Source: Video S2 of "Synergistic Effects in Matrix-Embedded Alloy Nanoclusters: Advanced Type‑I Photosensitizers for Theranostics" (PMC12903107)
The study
The authors make gold nanoclusters, some doped with silver, palladium or platinum, on cellulose nanocrystals, and test them for cell imaging and photodynamic treatment in cultured cells and in human tumour spheroids grown on chicken embryos.

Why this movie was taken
It gives a general view of a shell-less (ex ovo) chicken embryo culture. Membrane rings carrying spheroids of human SH-SY5Y neuroblastoma cells were placed on the chorioallantoic membrane (CAM) on embryonic day 7-8. The view is 4 days after transplantation and 3 days after adding silver-doped nanoclusters (CNC-AuNC@Ag). The protocol includes 30 min of light (405 nm in the text) the day after nanocluster addition; the movie caption does not mention light. The cells express eGFP (green) and luciferase (not seen here). Chicken embryos are strongly autofluorescent. Filmed on a fluorescence stereomicroscope; single view; frame interval and scale not given.

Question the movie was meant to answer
What do the embryo culture and the transplanted spheroid look like after nanocluster addition, and is GFP signal detectable?

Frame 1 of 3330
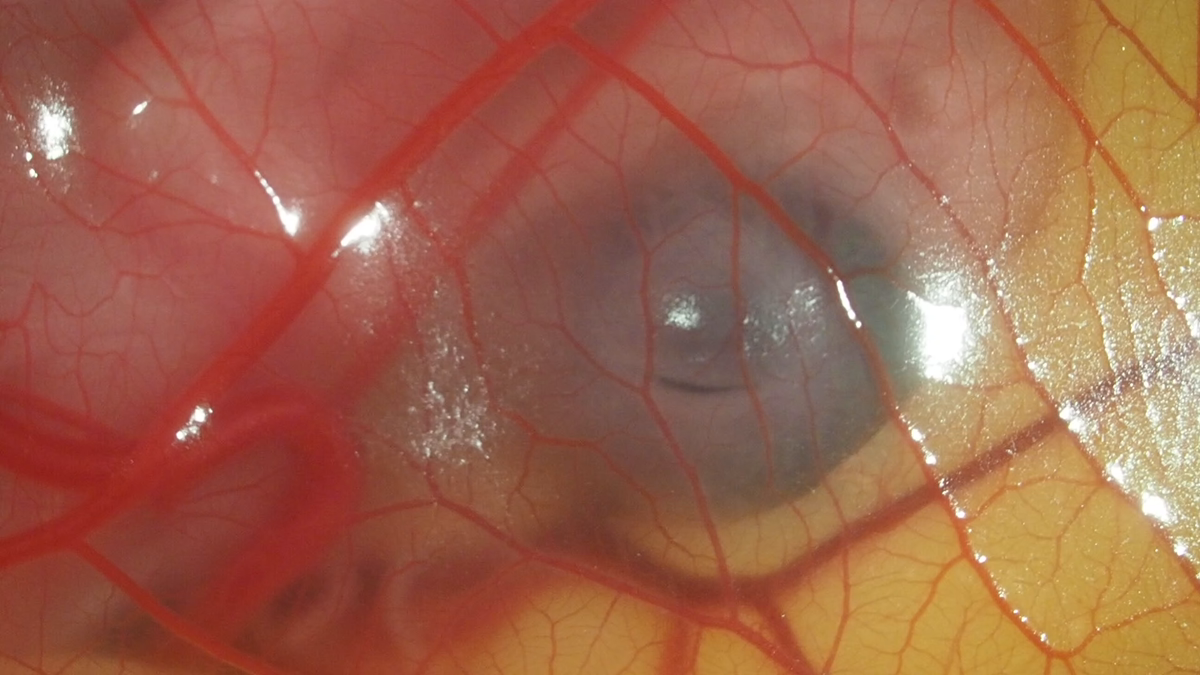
The embryo, now at about embryonic day 11-12, lives without its shell on its yolk and breathes through the chorioallantoic membrane (CAM), the fused chorion and allantois spread above it. Its heart pumps oxygen-poor blood through allantoic arteries into a dense capillary bed just under the CAM surface, where gas is exchanged with the air, and veins return the oxygenated blood. Yolk-sac vessels separately carry nutrients from the yolk.

Here the CAM appears well perfused: sharp, blood-filled trunks divide into ever finer branches, with no obvious haemorrhage or vessel loss in this area. Beneath it lies the embryo's pink body and a large, dark eye, its tone coming mainly from melanin in the retinal pigment epithelium. The broad, darker vessel crossing the yolk beneath the CAM network is probably a yolk-sac vessel, dark from less oxygenated blood, its depth, or both. A single frame cannot show flow or heartbeat.

The experiment uses this immature, graft-tolerant host to support human neuroblastoma spheroids, whose eGFP would report cells still holding the protein after nanocluster exposure. Neither ring nor spheroid is in view under this white light, so the frame shows the host's condition but nothing yet about the tumour or treatment.

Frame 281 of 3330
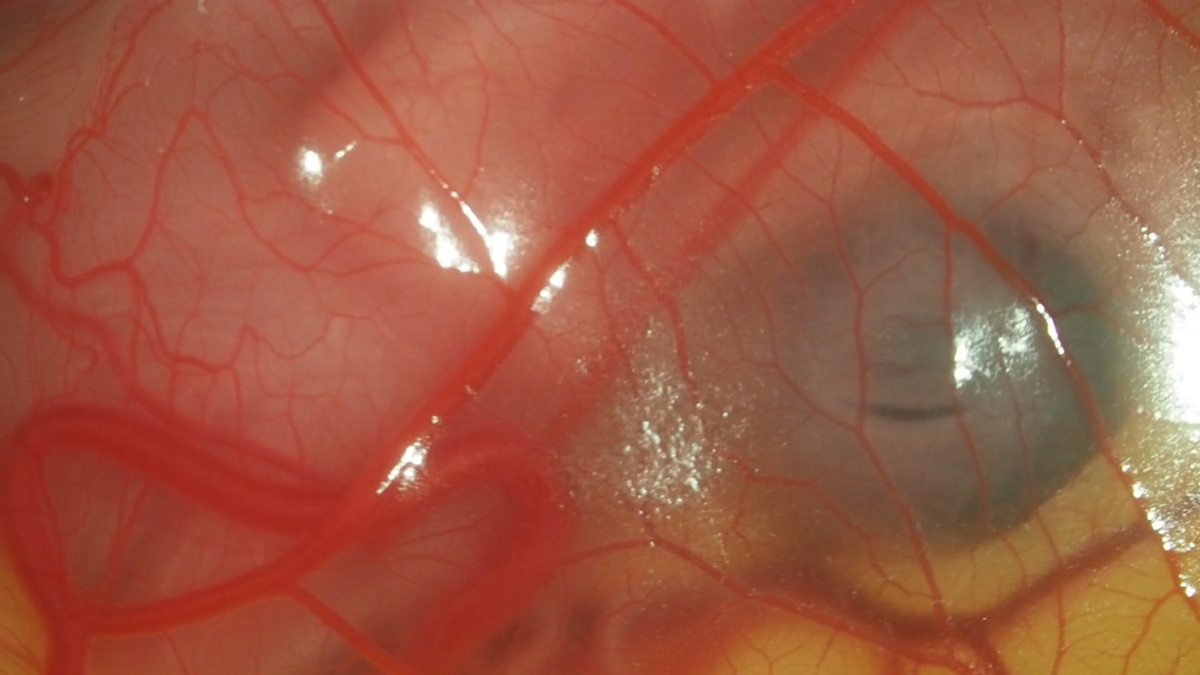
The embryo moves beneath its CAM during this interval: a dark slit over the eye widens and narrows several times, near frames 25-60, 80-95, 175-200 and 230-280. Its upper edge rises by up to about 7% of the eye's width while its lower edge, the eye and the CAM vessels above stay in register, and the first two episodes come while the view is still. This is probably a lid or nictitating-membrane edge, or the eyeball itself, shifting to expose more of the pigmented eye; changing glare alone would not move only one edge. Chick embryos older than about day 10 are active enough to be cooled against motion in eye imaging [PMC5453995]. The nanocluster-free embryo of Video S1 has a similar dark slit, so the structure is normal and not a treatment effect.

Later the CAM branches, eye and deeper yolk vessel shift together, so that displacement is the view being moved and not swimming or kicking. The CAM trunks keep their calibre with no new bleeding, which fits continued perfusion, although flow cannot be resolved.

The newly exposed area shows thick looping trunks, probably allantoic vessels with slack that tolerates embryo movement, and a winding vessel ending near a dark red knot. Winding can come from growth, membrane tension or remodelling, so without a ring or spheroid in view it cannot be called a tumour or nanocluster response.

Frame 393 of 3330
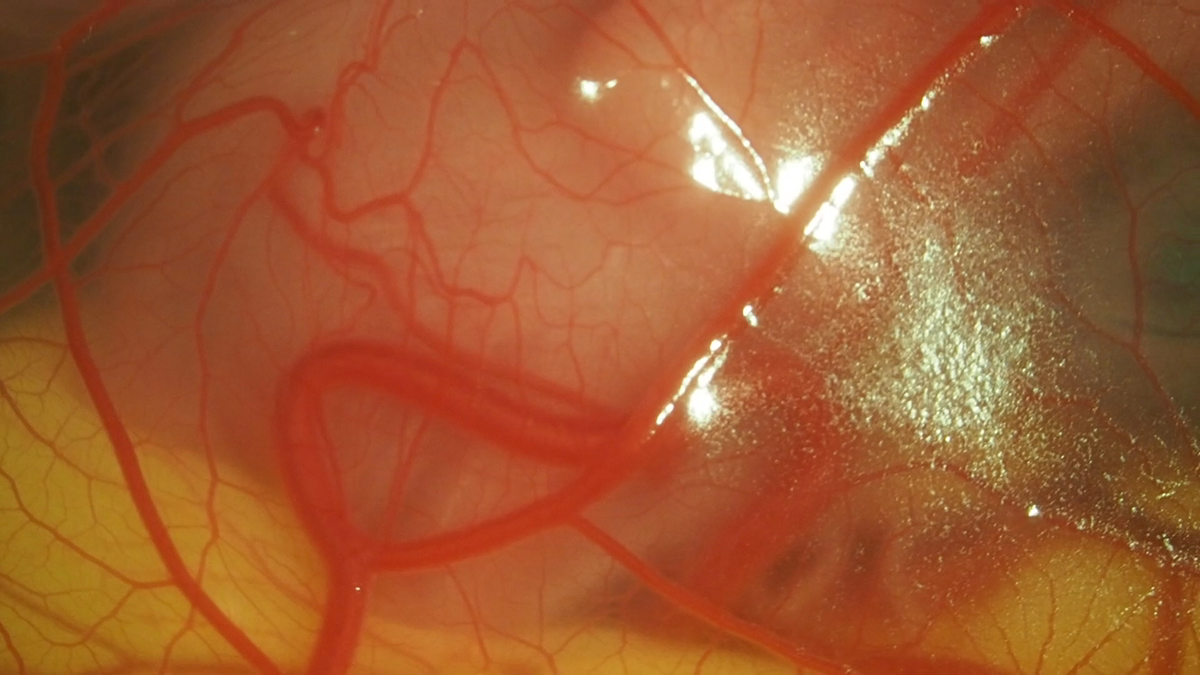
The CAM's circulation extends as a connected network past the embryo's body and over the yolk, with no clear physiological change over this interval. Eye, body and vessels all slide out of or into view together, so the view is still being moved over the culture. A newly visible long trunk sends fine branches across the yolk, and neither trunk nor loop shows obvious narrowing or bleeding, which is consistent with preserved perfusion.

I described the winding vessel as ending near a dark red knot, but it seems to continue through it into an arching vessel that meets the new trunk. The knot is therefore more likely a tight bend or junction than a haemorrhage, although a small clot or focal dilation remains possible.

The slit over the eye has narrowed to a thin line with fainter folds above it, and it now keeps its place beneath the CAM vessels, so the earlier lid-like movement has paused or is too small to see before the eye leaves the view. The growing glitter is surface glare, not nanocluster signal, and still no ring or spheroid is visible.

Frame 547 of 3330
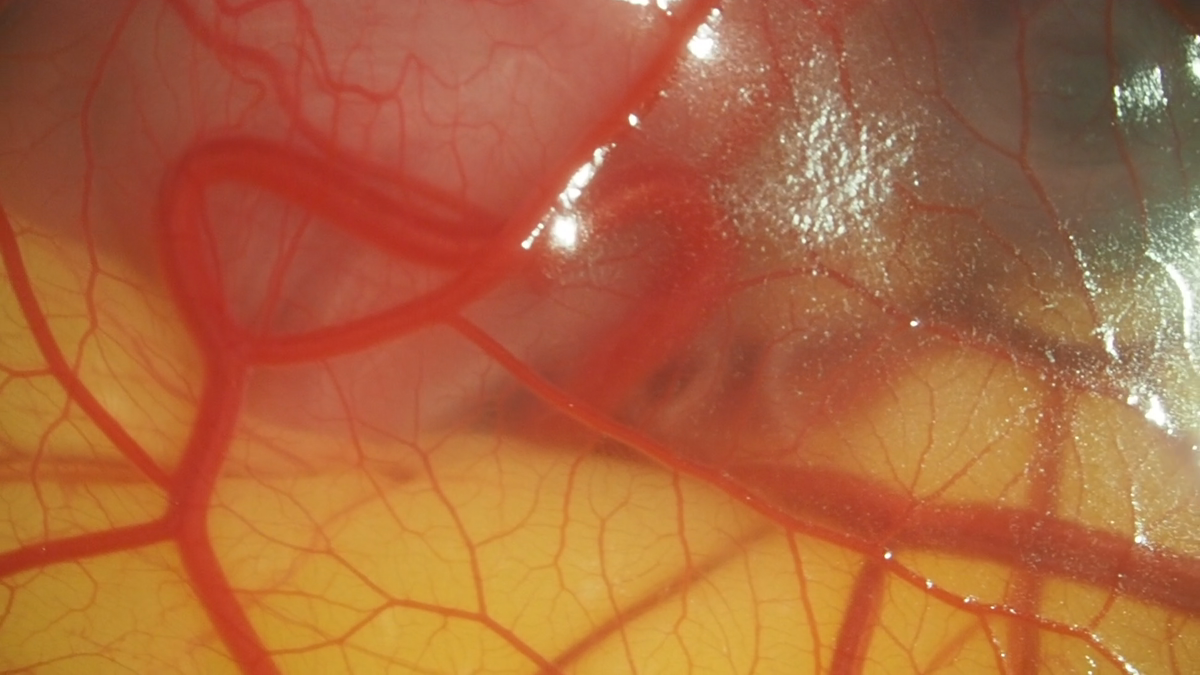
The CAM and yolk circulations show no clear physiological change; the culture is still being moved under the lens, which reveals how the vessels connect. The long trunk first seen over the yolk joins the stem of the thick loop, so the two belong to one CAM tree. Below that junction the stem gives off large side branches and then a fine mesh, which spreads gas exchange over a wide surface. All keep their calibre without visible bleeding. Which are arteries and which veins cannot be told without seeing flow direction.

Under this tree, a broad, blurred, darker vessel crosses the yolk, probably a yolk-sac vessel. Nearer the embryo, another deep vessel bends sharply as glare moves off it; it may be a main yolk-sac or allantoic vessel close to the umbilicus.

The pebbled glare probably reflects fine relief or drying of the CAM surface. The bright arc entering beside it could be a fluid edge or the ring's rim, but no spheroid is identifiable.

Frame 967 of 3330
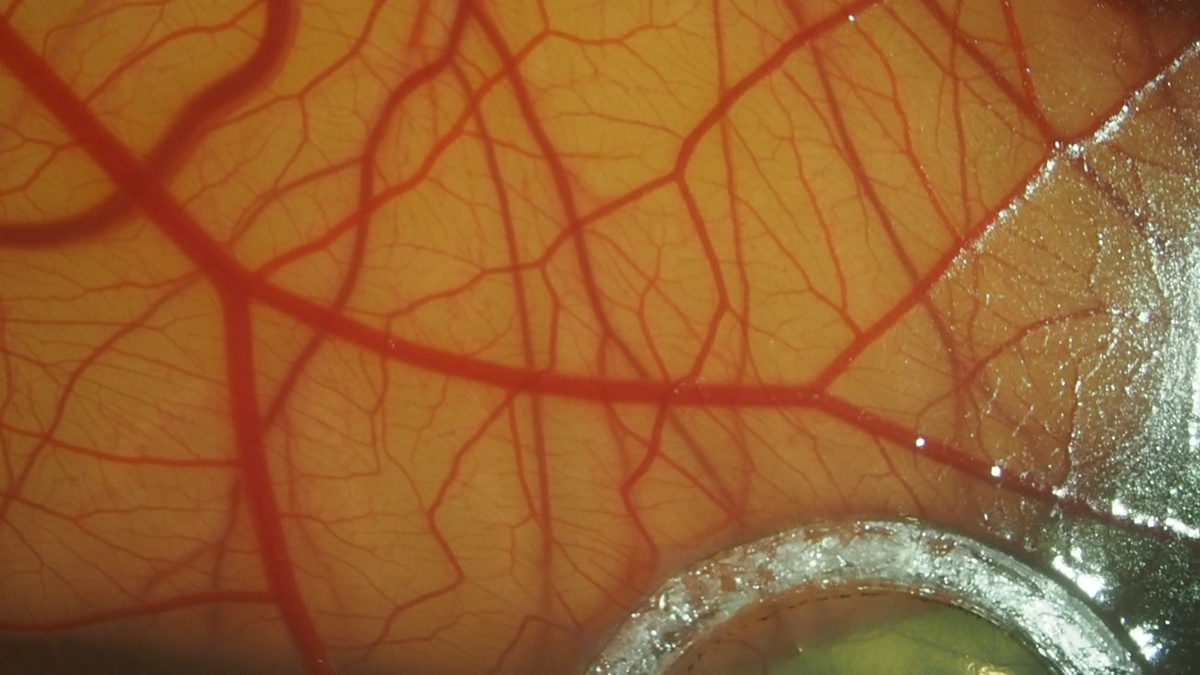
The embryo's CAM and yolk circulations show no clear physiological change while the view moves out to the transplant site. Following the stem below the loop, the CAM tree forks over the yolk, and one arm divides again just outside the ring. The graft site is therefore served by vessels that look intact, with no obvious bleeding or narrowing.

Beneath this tree, the broad vessel gives off winding branches that pass under the CAM stem and divide over the yolk. This supports their being yolk-sac vessels, which carry absorbed nutrients separately from CAM gas exchange.

Fine vessels approach the ring, but they may belong to the existing network. One view of its edge cannot show new growth drawn by the tumour. The yellow-green material inside could be the membrane, fluid, yolk seen through it or nanocluster residue; under white light it is not evidence of eGFP, and no spheroid is identifiable. The bright arc noted earlier was surface glare, not the ring, which lies much farther along.

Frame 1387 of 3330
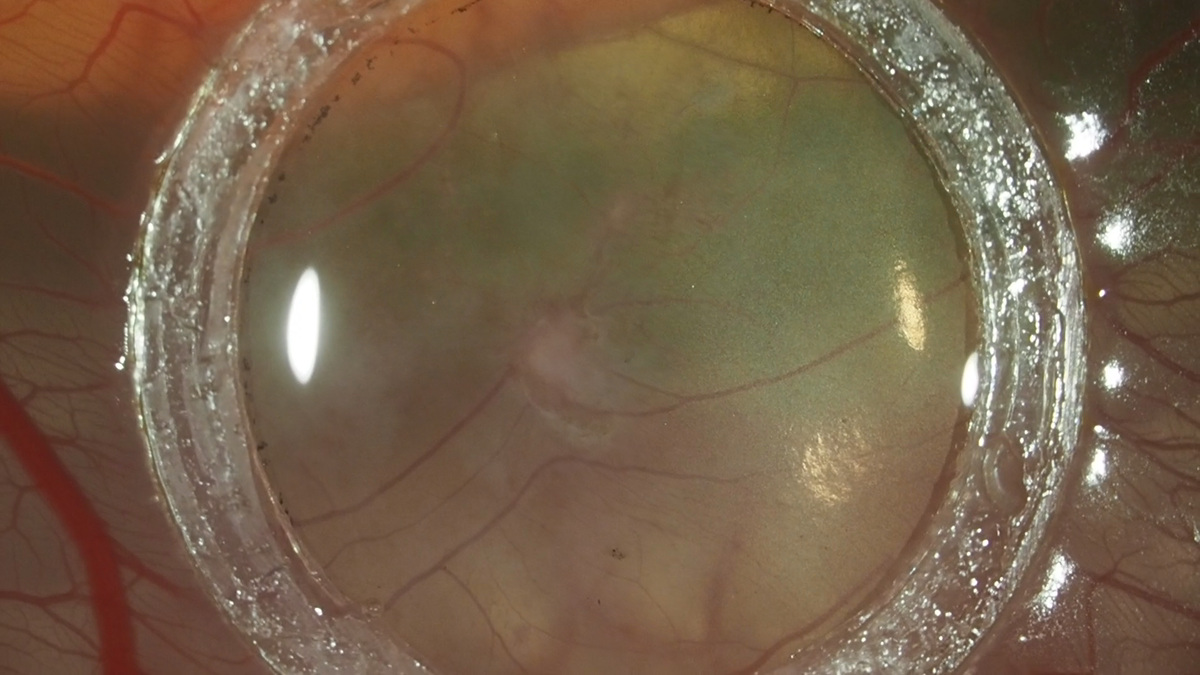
The graft site now comes into view. Inside the ring, the CAM holds a pale pinkish patch with a whitish crescent along its lower edge, and several thin vessels run toward it. It is probably the neuroblastoma spheroid settled on or into the CAM, though thickened or scarred CAM could look alike and no eGFP is shown under white light.

The converging vessels may be growing toward tumour signals such as VEGF, which SH-SY5Y cells secrete in culture [PMC11876694]. They could also be existing vessels drawn inward as the tissue puckers, or a response to the ring itself. In the nanocluster-free culture of Video S1, fine vessels also converge on several small pale patches inside the ring, so the pattern does not need nanoclusters. The vessels here stay continuous with no obvious bleeding, so there is no visible sign of gross vascular damage after treatment. They look duller inside the ring than just outside it, so their dullness may come from fluid, tissue or the ring's own porous membrane lying over them, and from the site lying past the bright edge of the yolk.

The yellow-green tint continues outside the ring, so it more likely comes from what lies beneath the CAM than from nanocluster residue, as I had allowed. The enlargement is zoom, not growth.

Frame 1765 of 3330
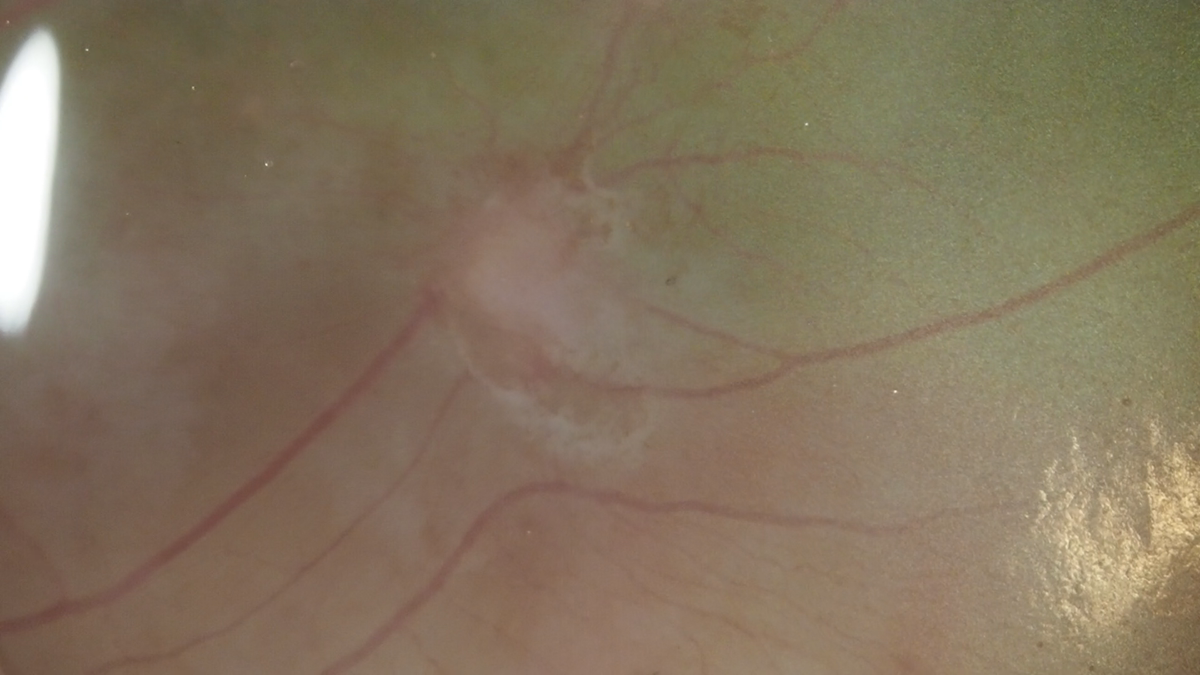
The graft and the CAM around it show no clear physiological change; the view zooms in, then refocuses, and the closer look shows how the host's vessels meet the probable spheroid. The vessel from one side forks just before the pale mass, with one branch running toward it and the other curving along its lower margin. On the opposite side a thicker trunk fades at the mass's edge, probably passing under or into it. This fits a graft in close contact with host circulation, but does not prove that blood enters it.

A neighbouring vessel bows toward the graft yet passes by, which modestly favours tissue being pulled inward, although new sprouting may also contribute.

The whitish material is ragged and also appears as strands at the upper margin, so it is a broken rim rather than only a lower crescent. It may be shed or dying cells, fibrin or thickened CAM epithelium; white light cannot show whether treatment killed tumour cells.

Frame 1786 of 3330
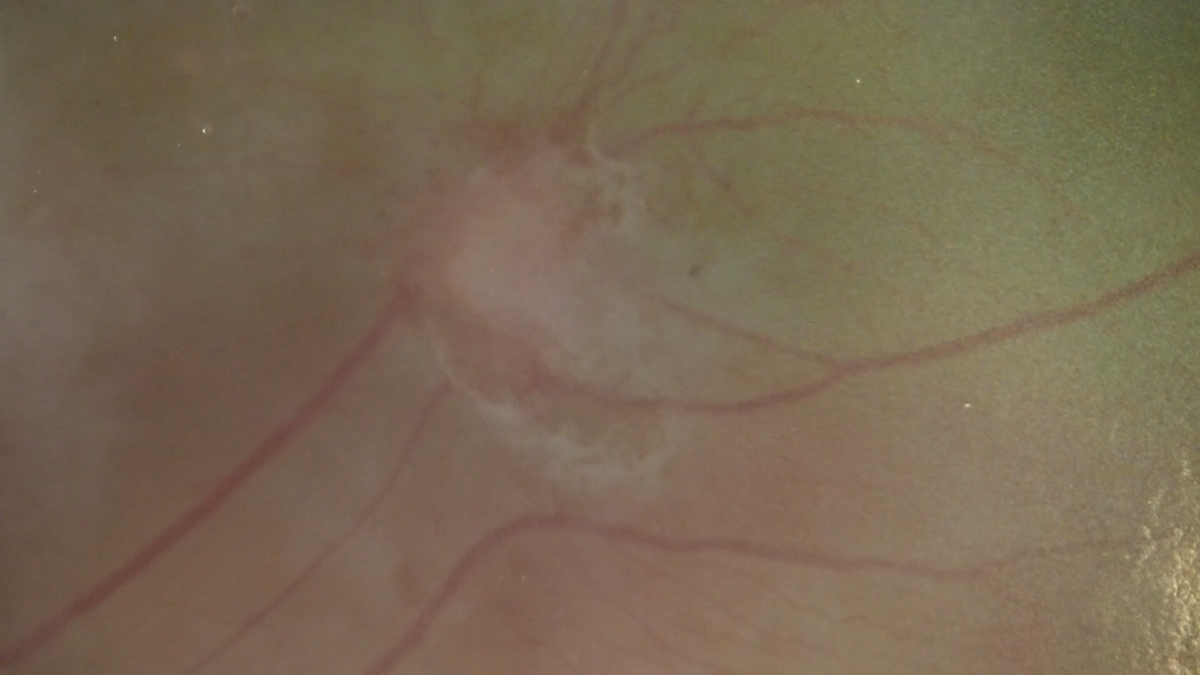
The graft and its host vessels show no visible physiological change. Distances along and across the site grow by about the same proportion, roughly a fifth, so this is further zoom and not swelling of the graft or stretching of the CAM. The vessels keep their paths and their width relative to one another; the slight overall dimming affects tissue and background alike, so it does not suggest loss of blood.

The closer view draws attention to the upper margin of the probable spheroid, where several thin vessels meet in a diffuse reddish zone. This may be a dense capillary bed, blood pooled in widened small vessels or a little leaked blood. The last possibility tempers my earlier impression of no bleeding, although the zone neither spreads nor deepens here. In other CAM grafts, tumour-induced vessels often gather at the edge, but the redness alone cannot show that these vessels are new or carry flow.

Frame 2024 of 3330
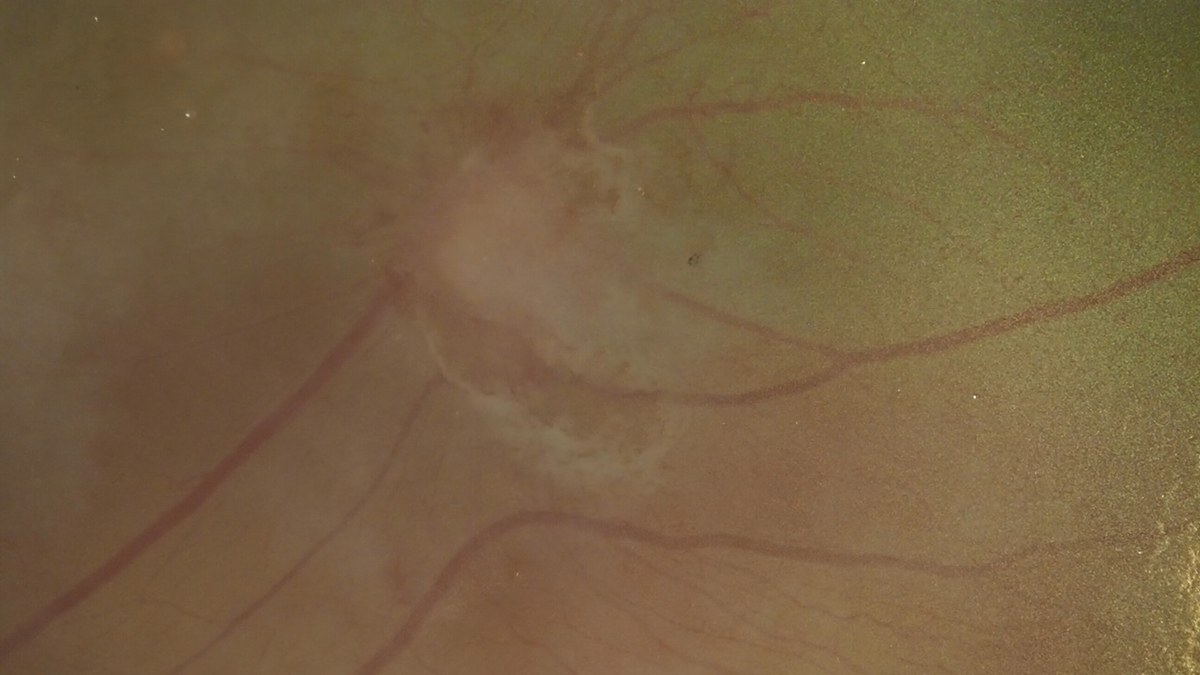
The graft and host vessels show no clear physiological change. Sharper focus now shows more of the fine CAM circulation that was already there, since sprouting could not produce so many branches this quickly. Slender branches leave the vessel passing below the graft, and a delicate branching network lies beside its upper margin. This small-vessel bed could supply the graft edge, though blood flow is still not resolved.

Thin vessels can now be followed into the reddish upper zone, and faint ones converge on the neighbouring margin. That makes a dense vessel bed somewhat more likely than leaked blood, but the zone stays diffuse and a small leak remains possible. The spoke-like pattern fits either tumour-directed growth or inward pulling of the CAM.

A fine grain overlies the trunk without breaking its course and spreads over tissue and vessel alike on that side, so it probably lies above the blood: epithelial relief, drying, the ring's porous membrane or deposited material. It cannot be called nanocluster residue. The yellow-green shift affects host tissue widely under changing illumination or colour balance, so it indicates neither eGFP nor blood deoxygenation.

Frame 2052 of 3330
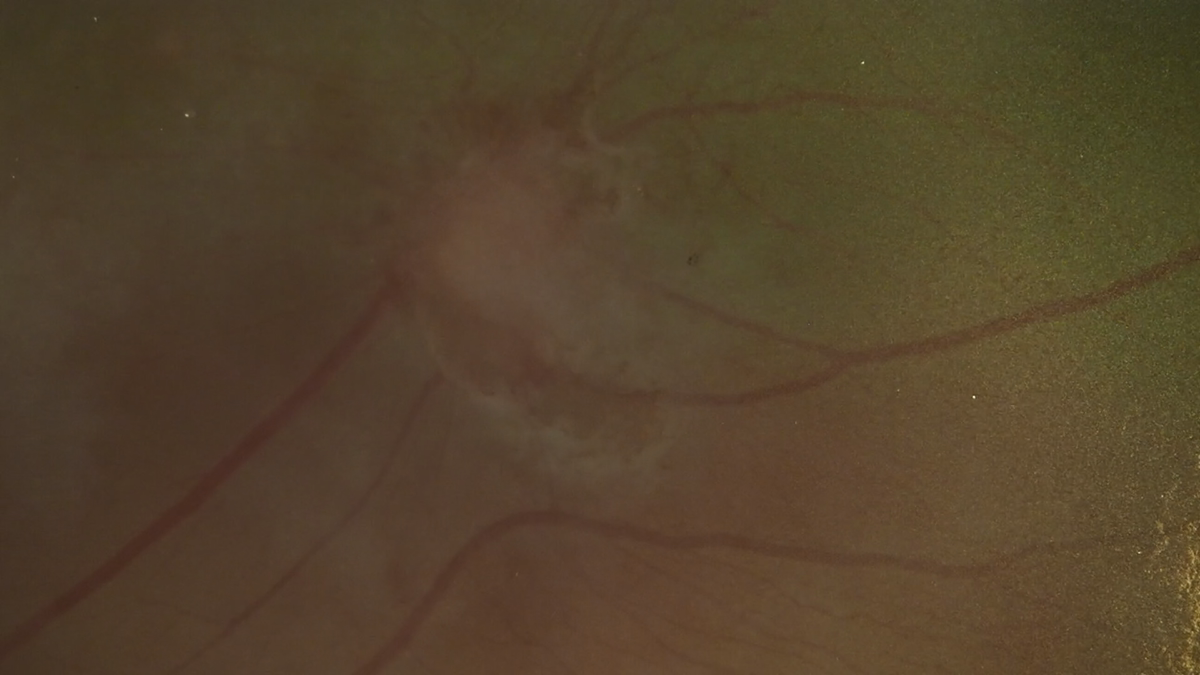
The graft and its host circulation show no visible physiological change. The whole field darkens steadily while the vessels keep their positions and widths, so this is most likely the white light being turned down, perhaps ahead of fluorescence viewing, and not failing perfusion. The finest CAM branches near the upper margin become hard to see because their contrast is lost; nothing suggests that they constrict or regress. The redder look of the larger trunks comes with the same lighting change and is not evidence of better-oxygenated blood.

The pale mass dims along with the CAM around it, so its brightness so far came mainly from white light scattered by dense tissue. No eGFP glow stands out yet, but this says nothing about tumour-cell survival until excitation light is clearly on. The diffuse reddish zone at the upper margin does not visibly spread, giving no sign of active bleeding over this short interval.

